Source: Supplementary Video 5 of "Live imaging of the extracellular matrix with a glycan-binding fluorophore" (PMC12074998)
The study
The authors make Rhobo6, a small dye designed to stay outside cells and become brighter and red-shifted when it binds reversibly to glycans, and test it as a label for the extracellular matrix (ECM) in purified substrates, cultured cells, tissues and animals.

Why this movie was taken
It is part of the work on tumour cells and the matrix around them. A spheroid of 4T1 mouse breast cancer cells, expressing membrane-tethered Venus (cyan), was embedded in a gel of 80% collagen type I and 20% Matrigel and bathed in serum-containing medium with 5 µM Rhobo6 (red, ECM). The medium was not exchanged. The movie is a single 3D rendering of two-photon volumes, 553 × 553 × 162 µm (box edges labelled), taken once per hour under incubation. The printed clock runs from 7 h to 50 h; time zero is embedding in the gel.

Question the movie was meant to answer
How do the spheroid and the labelled matrix around it look over about two days, and does either change in shape or arrangement?

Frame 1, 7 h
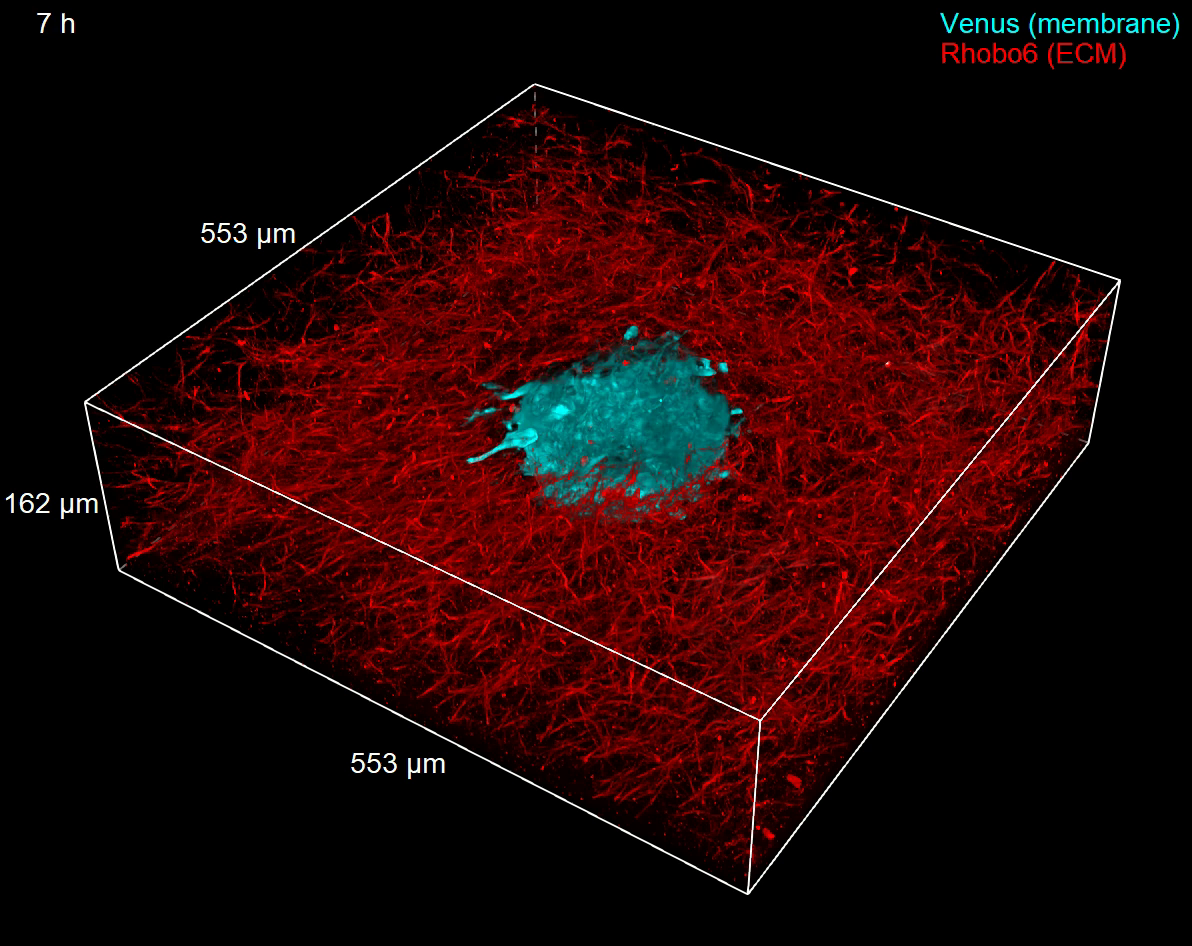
The spheroid is a cohesive ball of 4T1 mammary carcinoma cells, a line known for aggressive invasion and metastasis, held in a matrix it can grip, pull and degrade. Collagen I supplies the fibrous scaffold, and Matrigel adds basement-membrane components such as laminin and collagen IV. In other 3D cultures, carcinoma cells hold collagen through integrins and haul on it with actomyosin, while proteases open paths. Fibres pulled taut and radial can in turn guide cells outward. Venus outlines the cell membranes. Rhobo6 reports matrix glycans through reversible binding and stays outside cells, so it cannot by itself tell collagen from other glycan-bearing matrix, though the long fibres are probably collagen. The experiment asks whether cells and matrix reshape each other over two days.

At 7 h the tumour is still mostly one compact mass, roughly 150 µm across, but its edge is already active: several cells extend processes into the gel, most prominently a thick-based, tapering one on one flank, while much of the border stays blunt. This looks like early invasion, although a single frame cannot show whether these processes are advancing. The surrounding fibres form a dense mesh with local bundles of varied direction and no clear radial array around the spheroid, so any large-scale pulling has yet to show.

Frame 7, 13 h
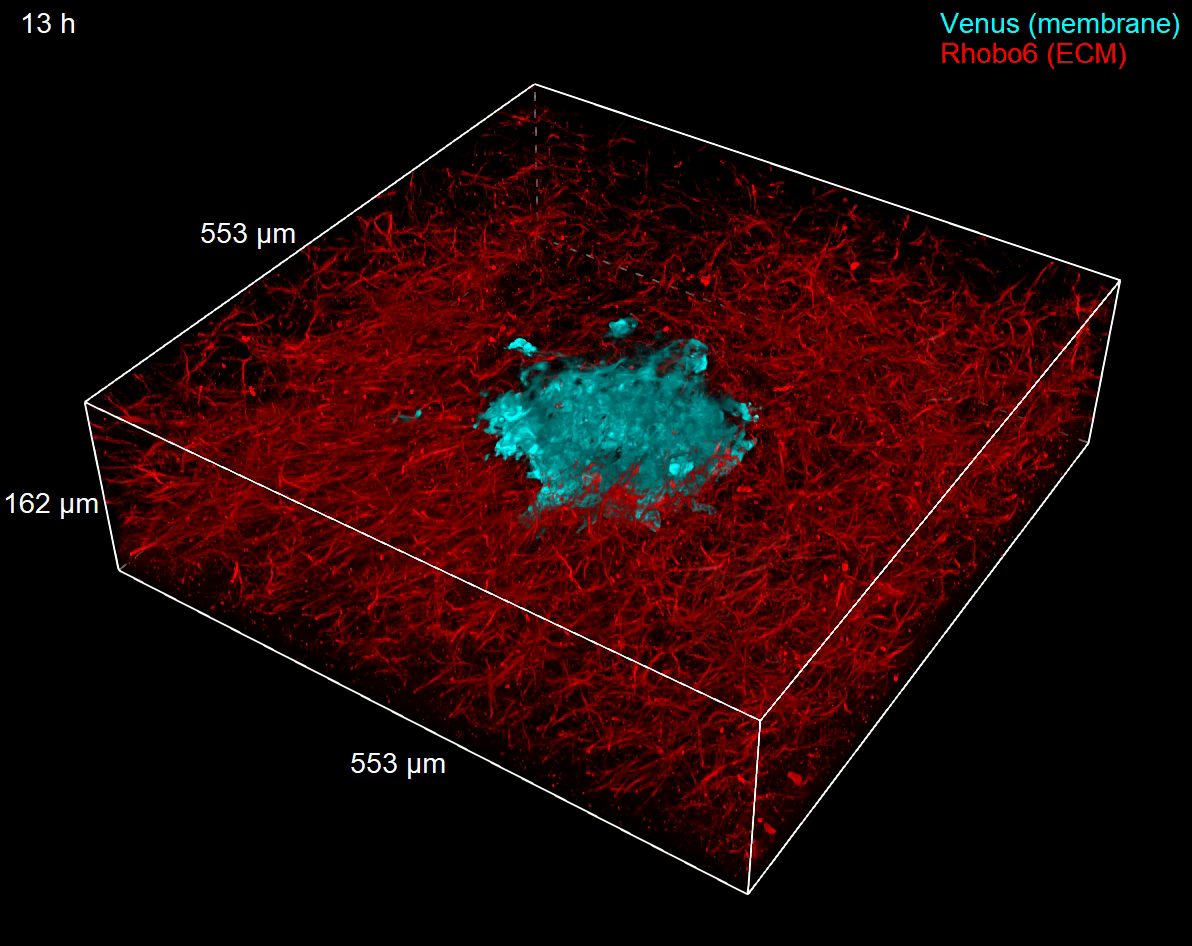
The tumour margin is shifting from probing the gel to moving whole cell bodies into it. The prominent process did not simply elongate: it shortened within an hour, reached out again, and by 10–11 h was replaced by a broad, lobed front of bulky cells that persists at 13 h. Such extend-and-retract cycles probably test adhesions before actomyosin pulls the cell body forward. On the far side, a small protrusion became a rounded body apparently separate from the mass. Another cell stretched out at 12 h and looks detached at 13 h, and a small Venus-positive piece has moved outward from the lobed flank to about 40 µm ahead of it. These may be single cells leaving, though thin connections could be hidden or too dim to see.

The labelled matrix thins on the far side, while fibres elsewhere stay dense. The fibres still visible there keep their arrangement, drifting with the rest of the gel by only about 1 µm per hour, so traction pulling them aside is a poor explanation. Local proteolysis or a loss of signal in that region remains possible; Rhobo6 alone cannot distinguish them. There is still no clear radial array around the spheroid.

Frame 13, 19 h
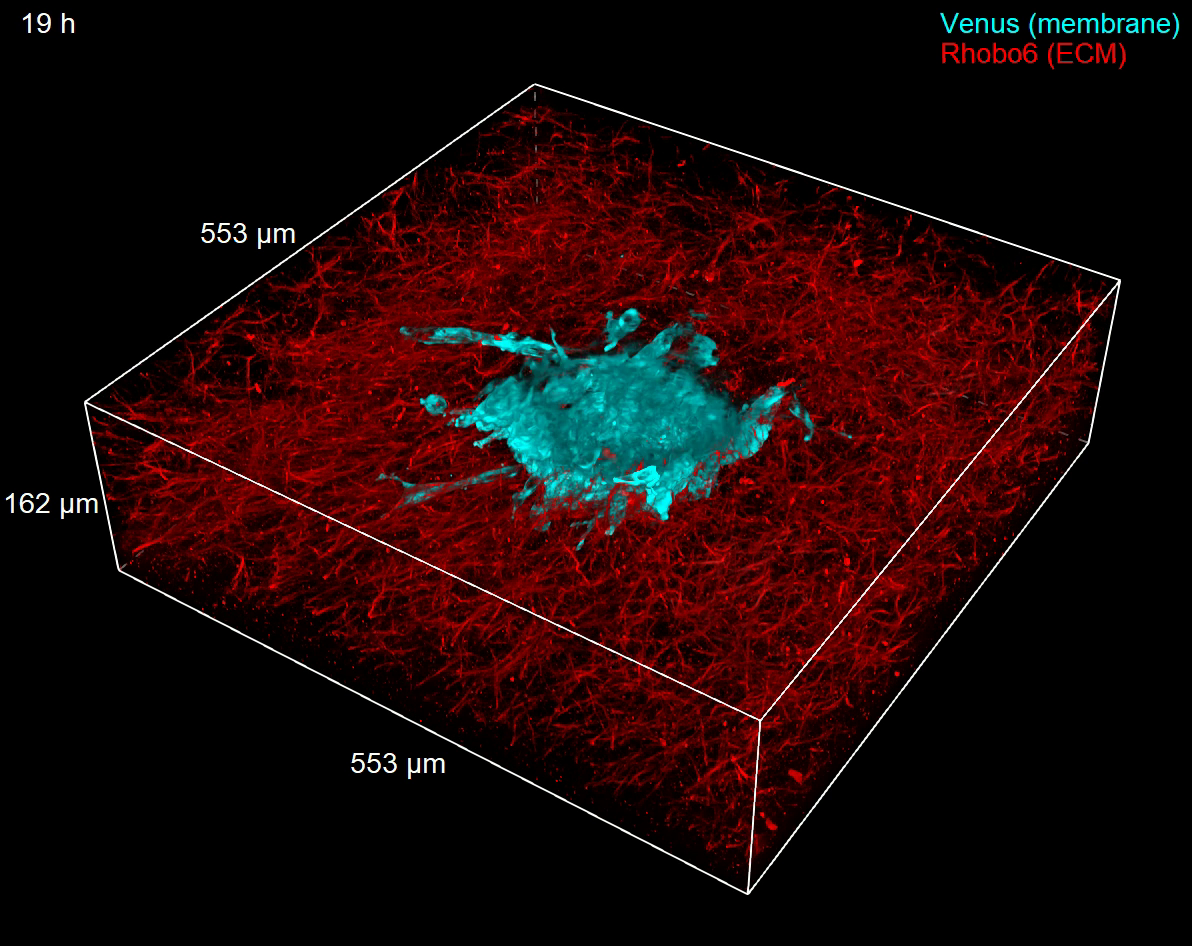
The tumour has moved from margin probing to sustained invasion, sending out strands that probably contain several cells in file. The cell I described as detached at 13 h is joined to the mass by a tail at 14 h, so it was probably leading a strand rather than leaving. That strand lengthens hour by hour to roughly 100 µm. On the opposite flank, another grows from about 14 h and thickens as cell bodies fill it; by 19 h slender cells lie beyond its tip, perhaps detached. Below the lobed front, a third, dimmer strand reaches out from about 15 h and is roughly 80 µm long by 19 h. The small piece ahead of that front enlarges into a whole rounded cell that holds its place while the front closes on it. Leaders probably pull on fibres and widen a path for followers; proliferation could help fill the strands, although in collagen alone 4T1 invasion did not depend on division (PMC9343607). The rounded far-side body stays beside the mass, which weakens the case for its escape.

In the thinned far-side matrix, largely the same fibres reappear by 15–17 h, so neither lasting proteolysis nor displacement explains the dip there; a temporary loss of signal fits better. Right behind the tumour, recovery is only partial. No clear spheroid-wide radial array has formed.

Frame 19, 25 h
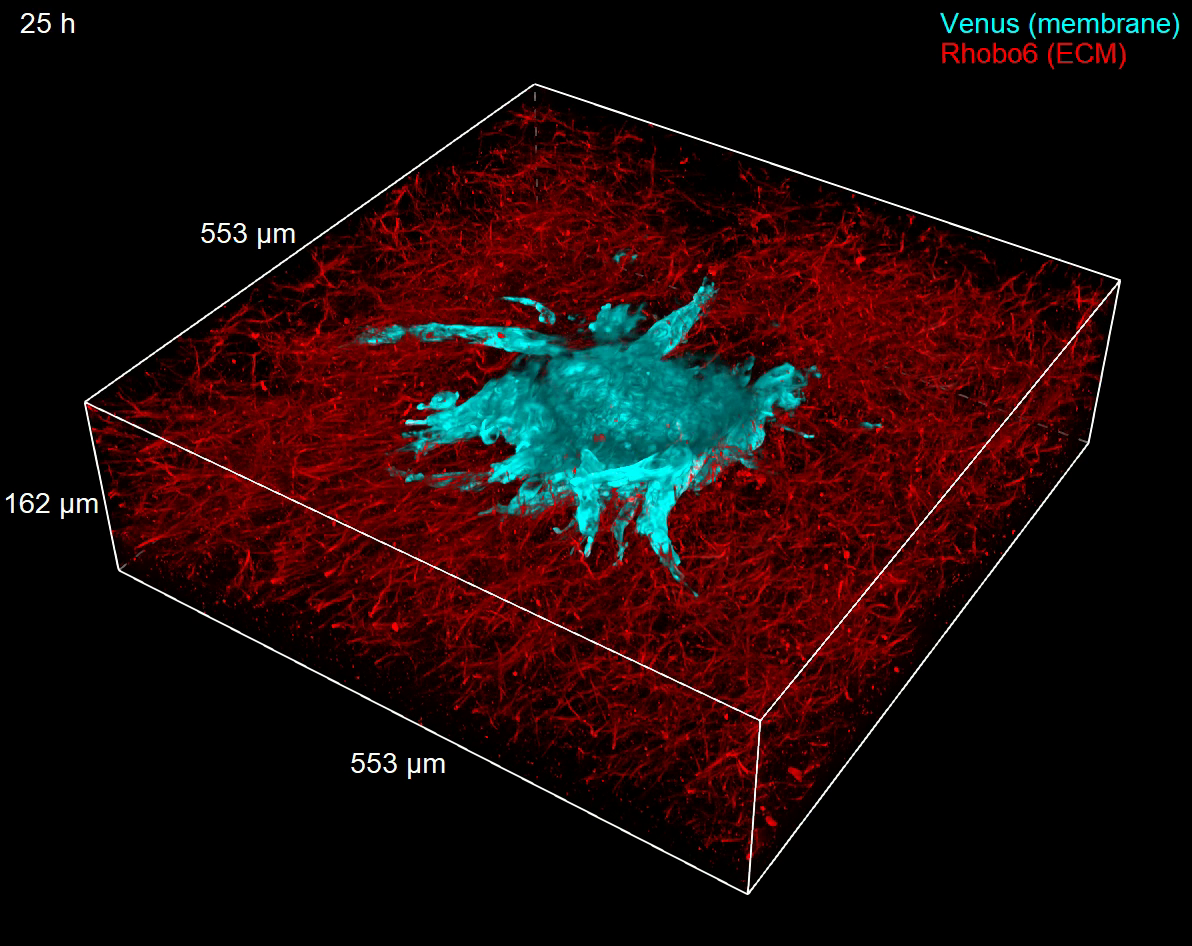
The tumour now invades on several fronts, with strands around much of its border, but individual strands still gain and lose ground. A far-side lobe becomes a tapered strand that lengthens steadily from about 21 h, gaining roughly 60 µm, while two near-side prongs extend and thicken. The broad flank below the long strand spreads into a front tipped with slender parallel processes that draw level with the rounded cell waiting ahead, so a cell that seemed to have left is being overtaken. The long strand persists with a thicker base and only modest net advance, perhaps because followers are filling a path already opened.

Other strands give way. On the opposite flank, one continuous taper reaches the slender cells at 22 h, so these had probably not detached, but by 23 h it has shortened into a bulky lobe. The dim strand below the broad front also shortens by 22 h and then runs alongside that front's processes. Lost adhesion followed by actomyosin recoil could explain both. Beside the long strand's base, a small spike gives way at 24 h to an elongated, apparently separate cell.

Fibres beside the broad front run roughly with its processes, as they already did at 19 h, so they may guide it; still no radial array surrounds the tumour.

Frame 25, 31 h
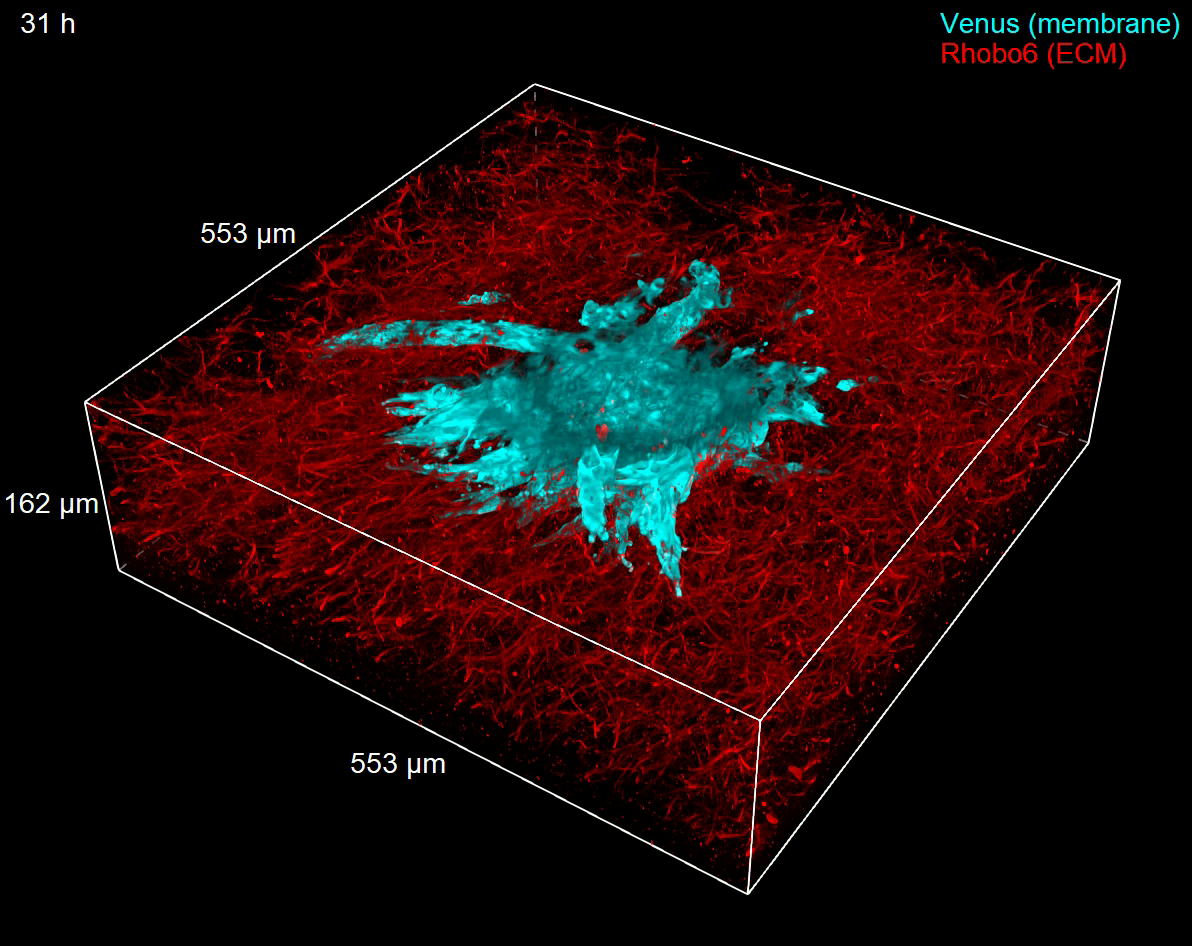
The tumour is now consolidating its invasion paths more than opening new ones, and its outline grows no faster than in the previous six hours. The long strand advances until about 27 h, then holds its length as a thick column; the volumes stamped 28 and 29 h are the same image, but the strand is also no longer at 30–31 h. The longer near-side prong gives up roughly 20 µm by 28 h and only regains it by 31 h, and the broad front resolves into more slender, tapered processes. Strands probably stall when leaders lose grip or meet dense matrix, while followers keep filling behind.

The opposite flank repeats its cycle: its lobe sends out a thick taper by 27 h, which has split into two prongs by 28 h and shortened by 31 h, leaving a small, apparently separate body beyond. The far-side rounded body, long quiet, stretches into a short strand and then breaks up into lobes.

The elongated cell beside the long strand moves outward tens of micrometres, mostly before 28 h, supporting its independence.

A compact Rhobo6-positive spot persists and grows brighter at the tumour body, perhaps trapped matrix or a dying, leaky cell. The fibres still form no spheroid-wide radial array.

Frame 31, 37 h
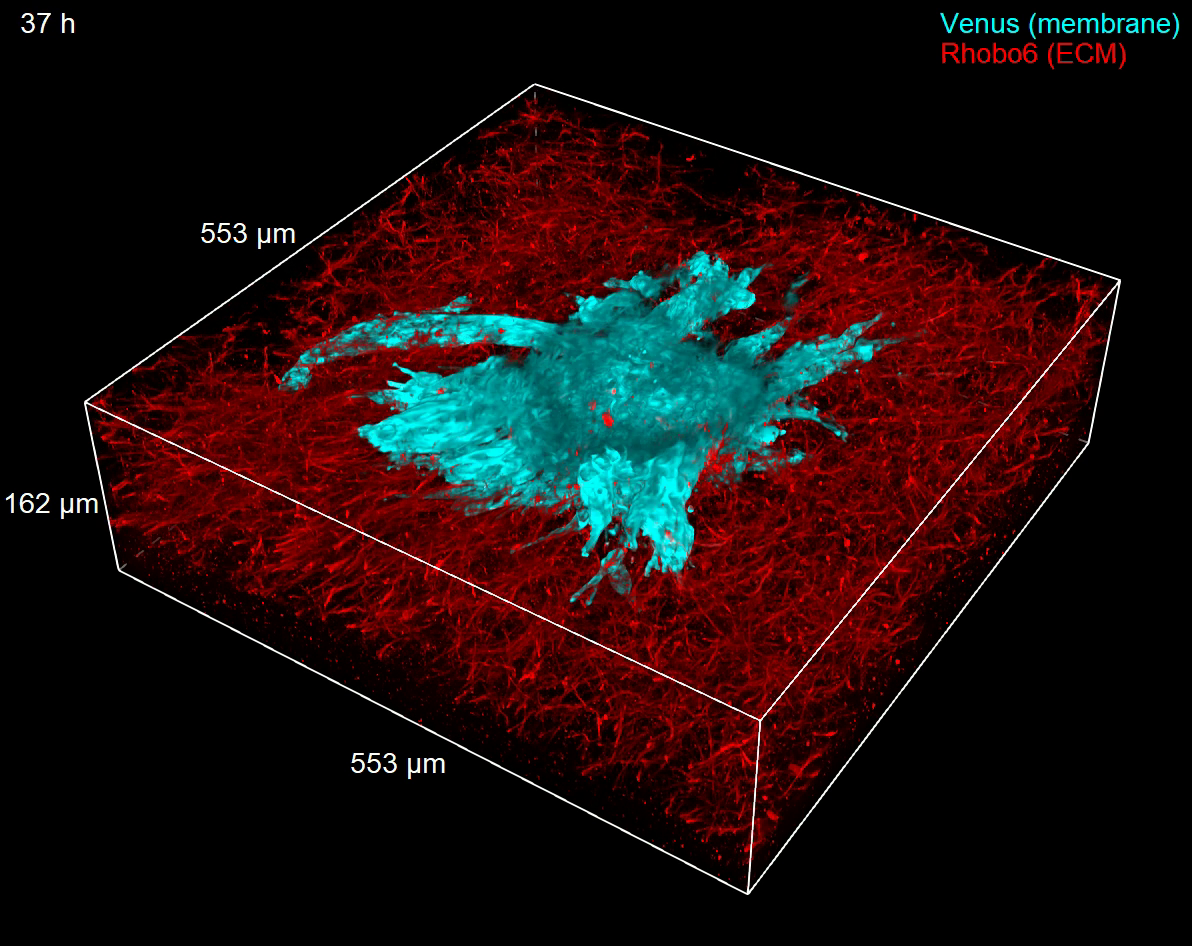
The tumour speeds up its outward push, its projected outline growing about 1.5 times faster than in the previous six hours, and some leading cells now seem to run ahead of their strands. On the near side, the longer prong reaches furthest at 32 h, then loses its taper within an hour and becomes a bulky lobe. From 33–34 h slender, dim cells appear just beyond the prongs, and by 37 h some look separate, with long thin processes. They may have broken cell–cell contacts there, or crept out from beneath, with their links hidden.

On the opposite flank, a small body travels outward by 33 h, but it does not get away. At 35 h it stretches a thin process back towards the advancing strand; by 36 h the outlying body is gone and a round cell caps the strand's tip, so it has probably been pulled or caught back. That strand gains roughly 70 µm, the largest advance of the interval. The lower prong there shrinks to a slender process.

The broad front advances as parallel cells fill the gaps between its processes, and the long strand's stall ends as its tip extends and bends. Fibres ahead of the broad front run largely parallel to it, consistent with guidance, traction or both. Alignment remains local. Smaller Rhobo6-positive spots intermittently join the persistent one.

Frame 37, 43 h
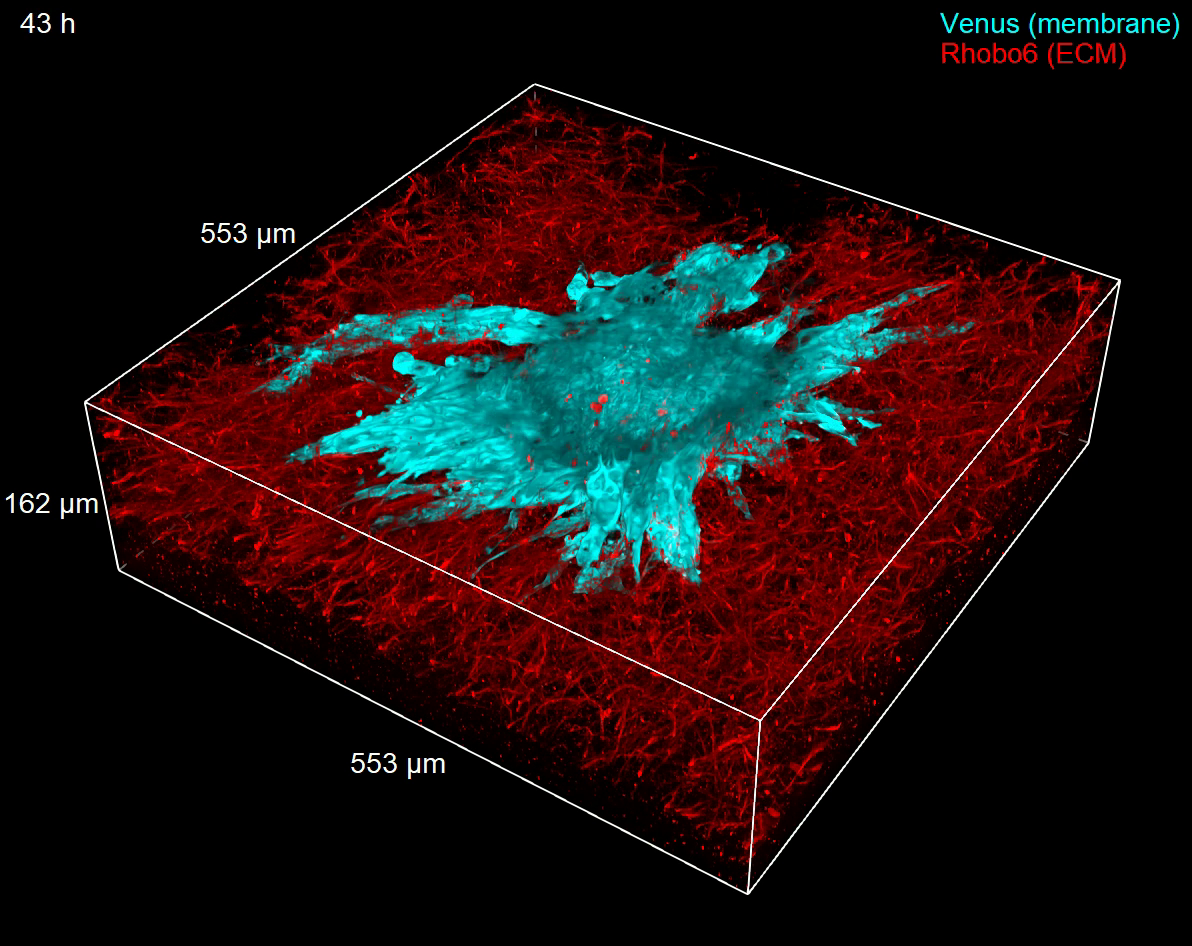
The tumour keeps up, rather than exceeds, the outward pace of the previous six hours, with the broad front now focusing into leader-tipped strands. Its blunt edge sharpens from about 40 h, and by 43 h one thick, tapered strand has pushed out by roughly 50 µm while slender strands below extend parallel to the local fibres. That fits contact guidance, although the cells' own traction may help keep those fibres aligned. At the front's upper edge, a stretched process gives way to a rounded cell by 42 h; retraction, mitosis or death could explain it.

The opposite flank also gains ground, extending two thin tips from 40 h, and its slender lower prong refills into a branched clump. Between that clump and the near-side prongs, a slender cell stretches out from 41 h into untouched gel, still linked to the mass at 43 h. The near-side prongs now meet the dim cells beyond them, weakening my suggestion that those had separated. The long strand's end loosens and thins, perhaps as cells spread apart or move deeper.

Matrix stays bright in the notch beside the near-side prongs, possibly compacted by pulling, but alignment remains local.

